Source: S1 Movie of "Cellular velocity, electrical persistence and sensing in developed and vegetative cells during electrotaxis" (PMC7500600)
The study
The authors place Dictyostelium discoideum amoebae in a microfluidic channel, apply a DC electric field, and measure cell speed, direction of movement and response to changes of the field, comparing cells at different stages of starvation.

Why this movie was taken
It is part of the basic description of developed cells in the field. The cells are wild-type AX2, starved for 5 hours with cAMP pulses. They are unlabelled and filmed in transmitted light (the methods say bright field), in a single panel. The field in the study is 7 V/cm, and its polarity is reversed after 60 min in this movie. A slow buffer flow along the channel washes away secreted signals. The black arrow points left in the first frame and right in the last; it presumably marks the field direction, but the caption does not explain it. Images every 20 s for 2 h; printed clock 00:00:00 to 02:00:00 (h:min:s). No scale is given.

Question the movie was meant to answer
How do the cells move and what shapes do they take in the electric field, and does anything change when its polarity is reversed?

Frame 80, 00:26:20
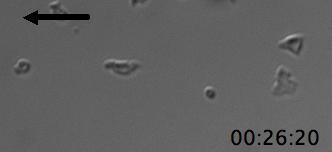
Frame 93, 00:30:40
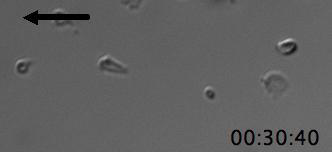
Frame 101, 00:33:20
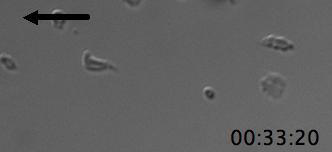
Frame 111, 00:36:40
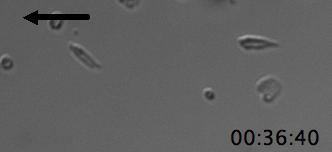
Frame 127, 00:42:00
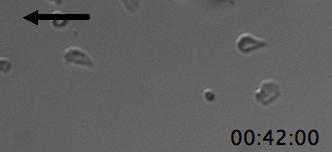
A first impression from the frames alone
Two poor travellers of the first hour become good travellers after reversal. Seen: the cell at the arrow hardly progresses in the first hour, then crosses several body lengths between about 01:15 and 01:30. The disc gains about one width from 00:26 to 00:59, then leaves the view within about 20 min of reorienting, now elongated and tailed. The notes report these separately; together they suggest that the second polarity draws a stronger response than the first. Inference: further development, priming by the first exposure, or steady flow opposing one field direction and assisting the other could explain it. The arrow hides part of one cell, so its identity is not fully secure.

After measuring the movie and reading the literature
Some amoebae speed up; paper already reports it
Two of four amoebae that could be followed across the field reversal clearly travel faster in the second hour, and this fits the gradual speeding-up over two hours that the paper already plots, although this single movie cannot say what causes it.

Two Dictyostelium cells were said to travel poorly in the first hour of an electric field and well after its reversal, suggesting a stronger response to the second polarity. The tests that would settle this, a two-hour movie without reversal, one without field, or one with flow or starting polarity exchanged, do not exist in the available material, so the cause is untested.

The late runs are there. The flat disc makes 3.9 px/min along the arrow in frames 227-268 against 0.7 in frames 80-178. But in frames 36-80 it had already travelled at 2.8 px/min: it was fast, slow and fast. The cell under the arrow runs at about 8 px/min once it emerges, but a second cell overlaps it from about frame 127, so its history is not secure.

Of four cells followed across the reversal, two gain speed along the arrow (central and disc), one does not change and one falls, its track being cut by the image edge. Path speed rises in all four at one-minute steps, but the focus steps at frames 181-183 and outline jitter grows with it. Median net speed over ten minutes rises clearly in only two.

The timing is mixed. In the first eight minutes after reversal three of four cells slow while they turn; the disc's path speed about doubles, against my reading. Two of four cells were already faster at the end of the first hour than in its middle, although the central cell shows no steady trend over the whole hour.

The paper reports the population trend: mean speed from 3.27 to 8.3 um/min over two hours, nearly flat in the first hour. Its field alternated every 30 min; the first reversal adds little, and speed keeps rising on return to an earlier polarity. This argues against a favoured polarity or a helping flow. Directionality hardly changes. Another laboratory saw almost no speed change on reversal in a shorter protocol.

I take the late runs as examples of that trend, at about 70%; chance among few cells, helped by selected windows and focus, is the main rival at about 20%. Field exposure, settling, flow and development remain unseparated: the paper's field-free data show direction for about 20 min, not speed over two hours. ACA- and amiB- mutants do not accelerate, which the authors connect only as speculation to cAMP production. The second movie is too short.

Conclusion: observation partly right, reversal reading not supported, and the trend is already the paper's own result.

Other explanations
1. Ordinary variation in few cells, with selected cells and windows and the focus step (about 20% as the whole account). For: disc was fast, slow, fast; 2 of 4 cells show no gain in median net speed; jitter rises after the focus step. Against: central cell's post-reversal 10-min net speed exceeds its pre-reversal maximum in 58% of overlapping windows, disc's in 44%. 
2. Reversal or second polarity itself draws a stronger response (about 6%). For: disc's immediate path-speed rise; central cell and disc faster afterwards. Against: 3 of 4 cells slow at first; Fig 3A shows almost no rise after its first reversal; PMC6679393 saw almost no speed change on reversal (different protocol). 
3. Flow or electro-osmosis favours one direction (about 4%). Against: Fig 3A would alternate with polarity; authors give shear 6 mPa and 0.8 Pa threshold. The flow direction here is not stated and was not measured, so not excluded for this field. 
4. For the arrow cell alone: two cells taken for one, not excluded.

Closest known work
PMC7500600 (source, opened) is nearest: same cells, field strength and duration; mean speed 3.27 to 8.3 um/min over 2 h across alternating polarity. Differs in 30-min reversals and population means. Nothing of substance is left as new; only that 2 of 4 cells in a 60-min-reversal movie fit the trend. 
PMC6679393 (passages opened): speed rises within 5-10 min of field onset, almost unchanged on reversal; 10 min per polarity, 15 V/cm. 
PMC6112078 (passages opened): pulsed and bipolar 5-10 Hz fields raise Dictyostelium speed above DC; different time scale. 
PMC8942472, PMC8201722: seen in search only, not opened.

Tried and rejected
First tracking script returned nothing; replaced. Automatic track of the arrow cell failed (66 of 129 frames), so hand waypoints. My first statement that no cell stepped up at reversal was too strong: longer-step test shows the disc does in path speed; the top-centre cell's apparent step at 1-min steps (1.08 to 1.99) disappears at 5-min steps (0.83 to 0.66) and is treated as jitter. Shape comparison across reversal dropped because of the focus step. Drift rejected with the bead. No um conversion.

